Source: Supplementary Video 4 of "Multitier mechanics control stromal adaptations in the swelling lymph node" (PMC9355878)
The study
The authors immunize mice (KLH in complete Freund's adjuvant) so that draining lymph nodes swell, and measure mechanical and structural properties of the node, its fibroblast networks and its capsule over two weeks.

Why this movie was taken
It gives examples of in vivo UV laser cutting of the network of T-zone reticular cells (TRCs), a fibroblast type, in surgically exposed inguinal lymph nodes of anaesthetised Ccl19-Cre mTmG mice. Membrane GFP marks fibroblastic reticular cells, including TRCs; it is shown in false colour, apparently dark purple (dim) to yellow-white (bright). Two panels: left, unimmunized (day 0); right, day 4 after immunization. The printed panel labels are the authors' interpretation. Imaging is by spinning-disk microscope at subcapsular interfollicular sites; the methods give 200 ms exposures and cuts 10 µm long in three planes 1 µm apart. A clock in seconds is printed at lower right, but its digits are hard to read (0 or 8). No scale bar is visible.

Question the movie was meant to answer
How does the network move after a laser cut, and does this differ between the two conditions?

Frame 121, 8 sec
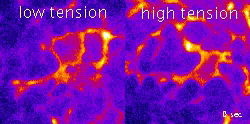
Fibroblastic reticular cells, including TRCs, form the living scaffold of the lymph node. In other work, they join through their processes into a continuous net, ensheathe collagen-rich conduits, and carry tension through actomyosin and matrix. Lymphocytes crowd the spaces between, and dendritic cells binding podoplanin through CLEC-2 can relax the fibroblasts.

Here membrane GFP outlines the net in both nodes. In the unimmunized node, strands enclose two neighbouring meshes that share a wall, and a thick junction below them sends out a long process. In the day 4 node, an arching strand borders a larger open mesh and meets others at broad junctions. The unlabelled spaces are probably packed with lymphocytes. Apparent breaks, such as those along the lower border of the day 4 mesh, may be strands leaving the optical plane.

No cut is evident, so this is probably the network at rest, with pulling forces balanced at its junctions. Its shape cannot reveal that tension, and curved strands appear in both nodes. Severing a strand removes one force, so the remaining ones should pull the cut ends and junctions apart. Initial recoil speed reports tension relative to local drag, so "low" and "high" tension remain to be tested.

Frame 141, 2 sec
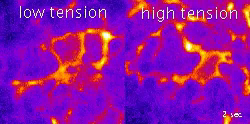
The fibroblastic reticular network holds its shape in both nodes over about two seconds. The clock runs on through 1 and 2 sec, so the opening time was 0 sec, not 8 as I read it. In the unimmunized node the paired meshes and their shared wall stay in place, and in the day 4 node the arching strand and broad junctions do too. No strand visibly parts or recoils, so the forces on each junction probably still balance, whatever their size.

This gives a short baseline: breathing, pulse and the fibroblasts' own contraction move the net too little to see here. T cells crawling at roughly 10 µm per minute, as measured elsewhere, would cover only a fraction of a micrometre.

By 2 sec the background haze brightens in both nodes. New GFP could not accumulate this fast, so an optical cause, possibly scattered cutting-laser light, is likelier than a cell response.

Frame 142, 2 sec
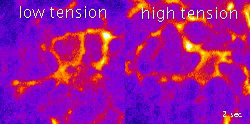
The laser has probably begun to damage one strand in each fibroblastic reticular network, although both nets still hold their geometry and nothing recoils yet. In the day 4 node, the thick GFP-bright stretch beside the broad junction becomes thinner and dimmer. In the unimmunized node, the long process also loses signal where it approaches the thick junction, more faintly.

Both losses run against the trend around them, because the haze over the neighbouring tissue keeps rising while other strands stay sharp. A focus shift would blur or dim more than these two short stretches, so it is less likely than a laser effect at each target.

Bleaching of GFP and real severance look alike at this stage. A real cut under tension should next carry the flanking ends and junctions apart; bleaching alone would leave them in place.

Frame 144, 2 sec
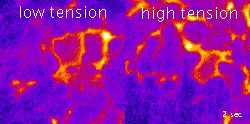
The laser has now probably severed one strand in each fibroblastic reticular network, removing a single pulling force from the junctions on either side. In the unimmunized node, the long process loses its GFP-bright link to the thick junction. In the day 4 node, the lower border of the large mesh opens between its bright fragment and the broad junction. The loss is abrupt, and haze falls in both nodes, as expected if scattered cutting light had caused it. That favours laser damage over the focus shift I considered for the earlier day 4 thinning.

Most of each gap is still missing membrane signal, not recoil: the isolated process in the unimmunized node and the farther end of the day 4 fragment barely move. The broad day 4 junction shows a slightly withdrawn near edge, which could be early recoil or ablation. A dark track beyond the day 4 strand suggests bleaching along the cut line, so severance awaits proof from sustained separation of the flanking junctions, and tension cannot yet be compared.

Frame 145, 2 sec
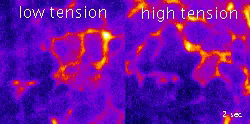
The fibroblastic reticular network keeps its cut-site gaps in both nodes but hardly relaxes within this fraction of a second. The haze has gone, and the tissue around each gap is now darker than before the laser fired. This dimming is deepest at the gap and fades with distance, so the laser probably bleached GFP in and out of focus around each target. The thick unimmunized junction and the near part of the broad day 4 junction dim in the same way, which need not mean that membrane was lost there.

Recoil should carry the cut ends apart. The outer end of the unimmunized process, the inner spot of the day 4 fragment, the paired meshes and the arching strand all sit where they did before the cut, so no large fast jump was hidden by the haze. The broad junction's near border may have shifted slightly, but local dimming could mimic that. If the strands are severed, drag from packed lymphocytes and restraint from neighbouring strands probably slow the response. The two nodes do not yet differ measurably in tension.

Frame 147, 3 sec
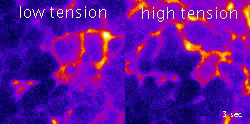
The fibroblastic reticular network barely relaxes into this next second: both cut-site gaps persist, with little movement of the strands around them. In the unimmunized node, the isolated process and the thick junction stay in place, and the paired meshes hold their shape. In the day 4 node, the fragment and broad junction also stay put. The edge withdrawal I suspected there has not grown, so ablation or local dimming explains it better than recoil.

The unlabelled spaces beside both gaps remain darker than before the cut. Haze alone cannot account for this, so loss of out-of-focus GFP to the laser is likelier than lymphocytes leaving.

The lasting gaps do not yet prove severance. Membrane GFP would probably need tens of seconds or longer to diffuse across a bleached stretch several micrometres long, so the lack of refilling fits bleaching too. If the strands are cut, drag or parallel attachments may be holding their ends, and the nodes still show no clear difference in tension.

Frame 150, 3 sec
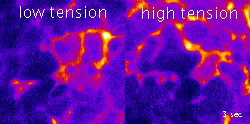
The fibroblastic reticular network remains nearly still in both nodes within this same second. In the unimmunized node, the isolated process and the thick junction may have begun to separate, but the change is close to the detection limit, and the paired meshes hold their shape. In the day 4 node, the fragment and the broad junction still face each other across a gap that has hardly changed, and the arching strand stays put.

A faint process below the unimmunized thick junction is now easier to make out. It was already dimly present, so it is probably clearer imaging rather than regrowth.

In slices of resting lymph node, the cut fibroblast network first recoiled at about 0.4 µm per second [PMC9355877]. Less than a second has passed here, so a recoil of that order would still be small. Strong drag, support from uncut strands or conduit matrix, or bleaching without full severance could each give the same picture. Neither node yet shows higher tension.

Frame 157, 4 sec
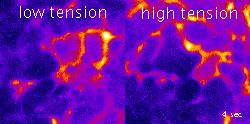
The cut ends probably begin to creep apart in both fibroblastic reticular networks, very slowly. In the unimmunized node, the inner bright spot of the isolated process edges away from the thick junction, while the paired meshes keep their shape. In the day 4 node, the outer spot of the fragment edges away from the broad junction by a similar small amount, while that junction's border stays where it was. Each gap has widened by only a few per cent since the cut, which is hard to see without comparing averaged positions.

This weakens bleaching without severance, since bleached but intact strands should not move apart. Roughly two seconds after the cut, it also argues against a large recoil that finished under cover of the haze. The relaxation is slow from the start, perhaps because packed lymphocytes, surviving strands or conduit matrix resist it. Incomplete severance remains possible, and a difference in tension between the nodes is not visible.

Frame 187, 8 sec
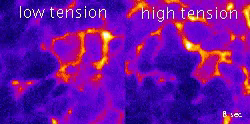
Both networks now relax slowly and locally. Over about four seconds, the inner spot of the unimmunized process draws back from the gap, and in the day 4 node the fragment draws back toward its attached end, its outer spot moving further than its inner one. The fragment is therefore shortening as well as shifting. The broad day 4 junction, which had held its place, begins to withdraw its border by the end. Since the cut, the day 4 gap has widened by roughly a sixth and the unimmunized gap by roughly a tenth. The paired unimmunized meshes and the fragment's farther anchor barely move, so whole-node drift cannot explain it.

Gradual creep suits elastic or actomyosin pull against viscous drag from packed lymphocytes.

A faint thread now spans the unimmunized gap more clearly than just after the cut. It may be a thin uncut remnant regaining GFP by diffusion, so severance there is probably incomplete. Different drag, anchorage or cut completeness could produce the small contrast between the nodes as readily as higher day 4 tension.

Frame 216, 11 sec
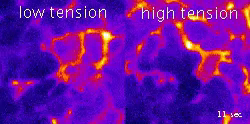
The broad day 4 junction now retracts clearly, and the day 4 gap opens faster than the unimmunized one. Over about three seconds, the junction's border facing the gap draws back and its lower corner pulls up, while its far corner stays nearly fixed. The cell is drawing in toward its anchors. Across the gap, the fragment moves away a little further. The day 4 gap is now about a third wider than just after the cut. In the unimmunized node, the process creeps on and the thick junction begins to draw back, so that gap has widened by only about a seventh.

The faint thread across the unimmunized gap is now at its clearest. A remnant like this could hold the two ends together and slow their separation.

Such delayed, slow movement fits stored tension released against viscous drag, but injury-triggered actomyosin contraction or tilting out of the plane could look similar. The contrast would fit higher day 4 tension, yet incomplete unimmunized severance remains a strong alternative.

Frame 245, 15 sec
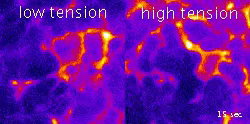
The day 4 network slows while the unimmunized network keeps relaxing. Over these four seconds, the day 4 junction's border still draws back and the fragment still edges away, but each by less than in the three seconds before. The gap is now over two-fifths wider than just after the cut. This slowing is expected if a released pull approaches a new balance with surviving strands and matrix.

In the unimmunized node, the isolated process moves steadily away from the gap, both of its bright spots together. The thick junction now takes part: its lower corner toward the gap withdraws and its remaining rim brightens, so membrane is probably gathering there as the cell draws in. That gap is about a fifth wider than at the start.

The faint thread still reaches across the unimmunized gap and may carry residual load. The two nodes therefore differ here in timing: the day 4 ends moved earlier and the unimmunized ends later. Neither gap closes, so there is no sign of repair.

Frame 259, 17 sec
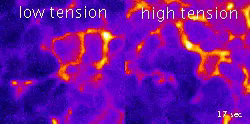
The unimmunized thick junction goes on retracting over these two seconds, while the day 4 network pauses. In the unimmunized node, the junction's lower corner and front draw further back from the gap, and the isolated process creeps the other way. The paired meshes barely respond. The gap is now about a quarter wider than just after the cut. In the day 4 node, the fragment's spots and the broad junction's border hold their positions within measurement error.

The day 4 movement therefore rose and then levelled off, which suits a viscoelastic net relaxing to a new balance. The unimmunized movement gathers pace at the junction instead. A partly cut strand giving way gradually could do that, as could a delayed contraction of the junction cell.

The dark spaces in the day 4 node, including its gap, lighten abruptly, too fast and too widespread for membrane regrowth or arriving cells. The unimmunized spaces do not. No new strand bridges either cut site.

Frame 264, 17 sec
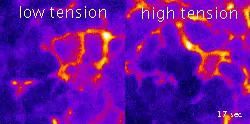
The fibroblastic reticular network shows no further measurable movement in either node within this same second, too short an interval for the slow unimmunized creep to show. In the day 4 node, the fragment's outer spot and the broad junction's border hold their positions across the gap. The fragment's inner spot only dims and flickers, with no shortening toward its anchor. The unimmunized process, junction and paired meshes also stay put.

The day 4 lymphocyte-filled spaces darken again, reversing the lightening I described, which confirms that it was optical and not cells or membrane entering the gap.

The faint thread across the unimmunized gap is harder to follow, partly because the spaces around it now brighten slightly. It is still there and has not visibly snapped, and neither end jumps. It may still link the two sides, but whether it bears load cannot be told from its brightness.

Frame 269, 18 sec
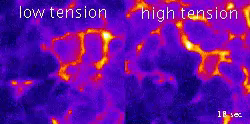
The unimmunized network keeps relaxing by a barely visible step over this second, while the day 4 network is almost still. In the unimmunized node, the isolated process edges further from the gap and the thick junction draws back slightly more, its rim toward the gap staying bright. The paired meshes hold their shape. In the day 4 node, the fragment's spots stay in place and the broad junction's border moves little, if at all.

The faint thread across the unimmunized gap is weaker than it was several seconds ago, although it can still be traced. It probably is a real, thin remnant, because it lies along the old course of the strand and persists when neighbouring frames are compared. Its fading as the ends separate suggests that it is being stretched thin or drawn back into the junction.

The two nodes therefore differ most in timing. The day 4 movement came earlier, and a possible tether in the unimmunized node keeps that from being a clean sign of tension.

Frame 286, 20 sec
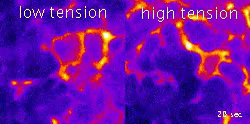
The unimmunized cut ends continue to separate and become more compact over these two seconds, while the day 4 network has nearly reached a plateau. In the unimmunized node, the thick junction withdraws further and its rim facing the gap forms a shorter, brighter stub. The isolated process moves away on the other side. That gap is now about a third wider than just after the cut. In the day 4 node, the strand behind the fragment looks patchier, but its spots hold position, and the broad junction's border creeps only slightly.

The outward movement of membrane landmarks on both sides is the best evidence here that the strands lost mechanical continuity, since bleaching would not move them. The brightening stub suggests that membrane folds or gathers as the junction cell draws in, perhaps through actomyosin, although some GFP recovery could add to it. Neither gap is closing. How much tension either node held before the cut is not revealed by this late movement.

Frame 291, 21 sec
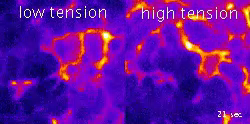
The fibroblastic reticular network shows almost no change over this second, because the remaining unimmunized creep is too slow to show in so short a time. In the unimmunized node, the isolated process keeps both bright spots and its side branch, and the thick junction keeps the bright stub it has formed. In the day 4 node, the fragment and the broad junction hold their positions across their gap.

The unimmunized lymphocyte-filled spaces darken all at once at the end, and the dim tip of the process shortens with them. Its bright spots do not move, so this is an imaging or compression change and not cell movement or retraction. The faint thread across the gap is now too dim to follow in a single frame, but it has been fading gradually and not breaking suddenly, so a thin remnant may still be there. This second adds nothing to the comparison of tension.

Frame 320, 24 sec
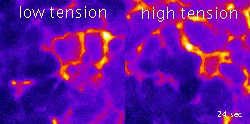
The unimmunized network is still relaxing over these three seconds, while the day 4 network moves very little. In the unimmunized node, the isolated process has drawn further from the gap, and the flank between its arm and side branch has hollowed, turning a triangle into more of a T. The thick junction withdraws again behind its bright stub, so the gap is now about two-fifths wider than just after the cut. In the day 4 node, the fragment's outer spot holds and the broad junction's border straightens slightly. The strand behind the fragment dims without shortening.

Not all day 4 movement is at the cut. A small junction on the far side of the broad junction has shifted gradually toward it since the first seconds after the cut, by an amount similar to the cut ends. Load may have been passed to it through the net, but lymphocytes crowding past, unlabelled here, could also have pushed it. The paired unimmunized meshes next to the retracting junction stay nearly fixed.

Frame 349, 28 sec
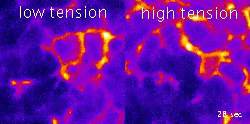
The unimmunized ends still drift apart over these four seconds, now more slowly, and the day 4 cut ends stay at their plateau. In the unimmunized node, the isolated process and the thick junction's stub each move a little further from the gap, which is now over two-fifths wider than just after the cut. In the day 4 node, the fragment keeps its two bright spots nearly in place, and its faint tip toward the gap lengthens and fades without a lasting trend. The broad junction's border holds, and its gap is about half as wide again as at first.

The strand above the broad junction and the small junction beyond it keep shifting slowly, so the uncut part of the day 4 net is not completely at rest. Surviving strands and matrix probably carry the load at the cut itself.

The thread across the unimmunized gap has faded nearly to its level just after the cut. Both gaps have opened by similar amounts, so total opening does not show higher day 4 tension; only the timing differs.

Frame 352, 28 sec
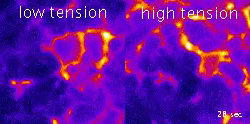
The fibroblastic reticular network shows no movement in either node within this last fraction of a second, and no repair. In the unimmunized node, the isolated process keeps its two bright spots and its T shape, and the thick junction keeps its short, bright stub. In the day 4 node, the fragment and the broad junction hold their positions across the gap. The process's side branch looks a little narrower and its dim tip fainter, but the unlabelled spaces around them change texture at the same time, so this is probably a compression refresh and not membrane withdrawing.

The side branch may help set how far the process can go. If it continues out of the optical plane to another strand or conduit, it could anchor the process and limit its recoil even after a complete cut. The distance each end travelled would then reflect local attachment as well as tension, so the comparison between the nodes remains unresolved.

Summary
Fibroblastic reticular cells form a continuous net around lymphocyte-filled spaces. In other work, this net carries actomyosin tension and is tied to conduit matrix [PMC9355877]. Both nets held still from 0 sec until about 2 sec, when haze rose and one strand in each lost its link. The tissue around each gap was then darker than before the cut, so the laser probably also bleached GFP there.

No large jump accompanied the cuts. The ends then separated slowly. In the day 4 node, the fragment drew back first; from about 8 sec the broad junction's border straightened and its lower edge pulled up. Most of this was over by about 15 sec. In the unimmunized node, the process retreated steadily, and the thick junction followed mainly after about 12 sec, condensing from a broad, dim patch into a short, bright stub. It was still creeping at 28 sec. Outward-moving ends favour severance over bleaching alone. Slow local relaxation fits stored tension released against drag, with active contraction possible. Neither gap closed.

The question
The movie answers this partly. Both networks relax after a cut, over seconds to tens of seconds (compare 3, 8, 11, 15, 20 and 28 sec). Between about 6 and 14 sec, the day 4 gap opens roughly twice as fast. The unimmunized gap then catches up: by 28 sec both have opened by a similar distance, more than two-fifths of the unimmunized gap's first width and about half of the day 4 gap's. The clear difference is timing, not total recoil. In the first two seconds after the cut, when speed would report tension relative to drag most directly, the two are indistinguishable here.

In another study of cut node slices, initial recoil was slower than at rest on day 3 after immunization (0.30 against 0.42 µm per second) and faster on day 5 (0.71) [PMC9355877]. Day 4 lies between these opposite changes. With one cut per condition, different geometry, a possibly incomplete unimmunized cut and no scale bar, "high tension" is not established by this movie.

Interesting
A faint thread spans the unimmunized gap. It grows clearer until about 10 sec and fades as the junction retracts. A thin uncut remnant may have regained GFP and then stretched or been drawn in, which could explain the late recoil. I am fairly sure of the thread but unsure that it bears load. Cutting it a second time would tell.

The cut ends become compact. The unimmunized junction forms a bright stub and the process changes from a triangle to a T shape. Membrane may be gathering as the cells retract, perhaps through actomyosin. I am moderately sure of the shape change but unsure of its cause. Cutting with myosin inhibited, while imaging F-actin and calcium in three dimensions, would separate passive recoil from a wound response.

Deformation spreads differently. The paired unimmunized meshes barely change, while in the day 4 node a small junction beyond the broad one shifts gradually about as far as the cut ends, and the strand above the broad junction brightens steadily and moves slightly. The other day 4 strands move less, so whole-node drift cannot explain it. Load may be redistributing through the uncut net, or lymphocytes or tilt may be moving it; my confidence in the cause is low. Volumetric imaging with labelled lymphocytes and collagen would separate these.

